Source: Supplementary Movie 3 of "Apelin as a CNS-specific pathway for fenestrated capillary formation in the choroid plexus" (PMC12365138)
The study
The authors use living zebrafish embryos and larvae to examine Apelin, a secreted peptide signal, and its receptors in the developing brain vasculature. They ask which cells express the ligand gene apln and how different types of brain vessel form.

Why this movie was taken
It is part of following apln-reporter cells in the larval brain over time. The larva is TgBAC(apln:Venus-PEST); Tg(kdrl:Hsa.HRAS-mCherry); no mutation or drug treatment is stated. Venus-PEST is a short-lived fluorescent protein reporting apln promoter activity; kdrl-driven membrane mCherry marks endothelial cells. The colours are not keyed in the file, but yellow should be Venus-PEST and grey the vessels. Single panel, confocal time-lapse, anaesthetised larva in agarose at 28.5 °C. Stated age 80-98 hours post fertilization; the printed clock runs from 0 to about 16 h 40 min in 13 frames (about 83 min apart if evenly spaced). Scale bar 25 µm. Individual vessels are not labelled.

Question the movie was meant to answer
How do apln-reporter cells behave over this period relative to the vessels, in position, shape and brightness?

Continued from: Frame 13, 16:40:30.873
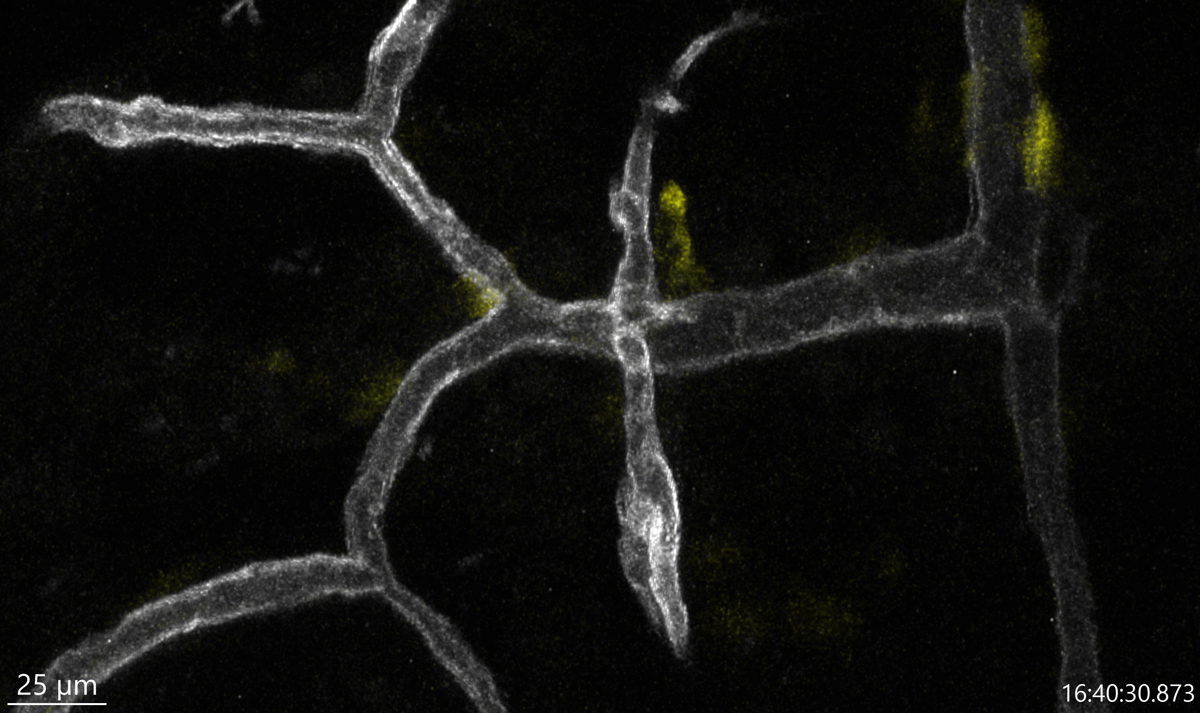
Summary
Endothelial cells form the brain's vessel tubes, probably the dorsal longitudinal vein and its connecting cerebral veins, and the strongest apln-expressing cells lie beside them, placed to release Apelin close to endothelium that may carry its receptors (not labelled here). At 0:00, Venus-PEST also marks many dimmer cells in the tissue between. Through 3:51 and 8:59, the strong cells stay with the same vessel segments as the network shifts, while rounding, flattening or repointing their processes. The main tubes keep their connections; several apparent gains and losses, including curved tubes present at 8:59 and gone by 12:51, reflect imaging depth or tilt.

Two sites change more actively. Where the trunk meets the broad vessel, a thin strand seen from 2:34 arches back and forms a closed loop by 7:42, probably by sprouting and remodelling. From 7:42-8:59, the shorter slender branch extends filopodia-like processes; by 15:25-16:40 one is a thick arm about 30 µm long while its competitor is a stub, consistent with selection of a leading protrusion.

Venus-PEST falls steadily from the start, by about 63% at 8:59 and 86% at 16:40, while mCherry falls only about 15%. It persists mainly on one wall of the broad vessel and beside the sprout.

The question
The movie answers partly. Position is clearest: the followed cells stay perivascular throughout, with no visible migration along vessels or incorporation into their walls. Shape also changes clearly: the junction cell forms a ring around a dark core at 2:34-3:51, keeps a crescent around a pocket through 8:59 and is more compact later; the cell beside the shorter slender branch loses long processes and becomes a column by 12:51. Brightness falls throughout, halving about every 5.4 hours. The paper's companion movie of an older larva (85-104 hours) shows a similar apln-reporter loss while pdgfrb:EGFP stays steady, so the decline is repeatable, but bleaching could contribute in both. Some strong cells along the trunk overlap pdgfrb signal there, supporting mural or fibroblast identity, subject to Venus-EGFP spectral overlap; pdgfrb:GFP can label both types (PMC7644104). The frames cannot settle cell identity, exclude weak endothelial expression, or show that Apelin causes the sprouting.

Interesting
First, endothelial processes repeatedly enter tissue occupied by apln-reporter cells: the sprout's arm, filopodia beyond the longer branch at 10:17-12:51, and the loop's outer corner at 6:25-8:59. Local Apelin might guide them; in the trunk, tip cells follow apln-expressing neural cells (PMC11225789). Confidence is low, from one larva in projection. Ablating neighbouring apln cells, or imaging apln and receptor mutants, would test this.

Second, reporter loss is uneven: from 0:00 to 16:40 interstitial cells lose over 80% of peak signal and the junction cell about three quarters, but the outer-wall cell of the broad vessel and the cell beside the sprout lose only about half. Local cues may maintain apln there. Confidence is moderate that the loss differs, low about the cause. Reduced-exposure siblings and apln in situ hybridisation at both ages would separate transcription from bleaching and depth.

Third, the junction cell's dark pocket, about 12 µm across when ringed at 3:51, stays cupped for hours. That favours a neighbour it partly embraces, or a stably curved cell, over a brief fold, but confidence is low. Faster imaging with membrane labels, plus fibroblast, mural and perivascular mrc1a markers, would identify the structure and the cell.

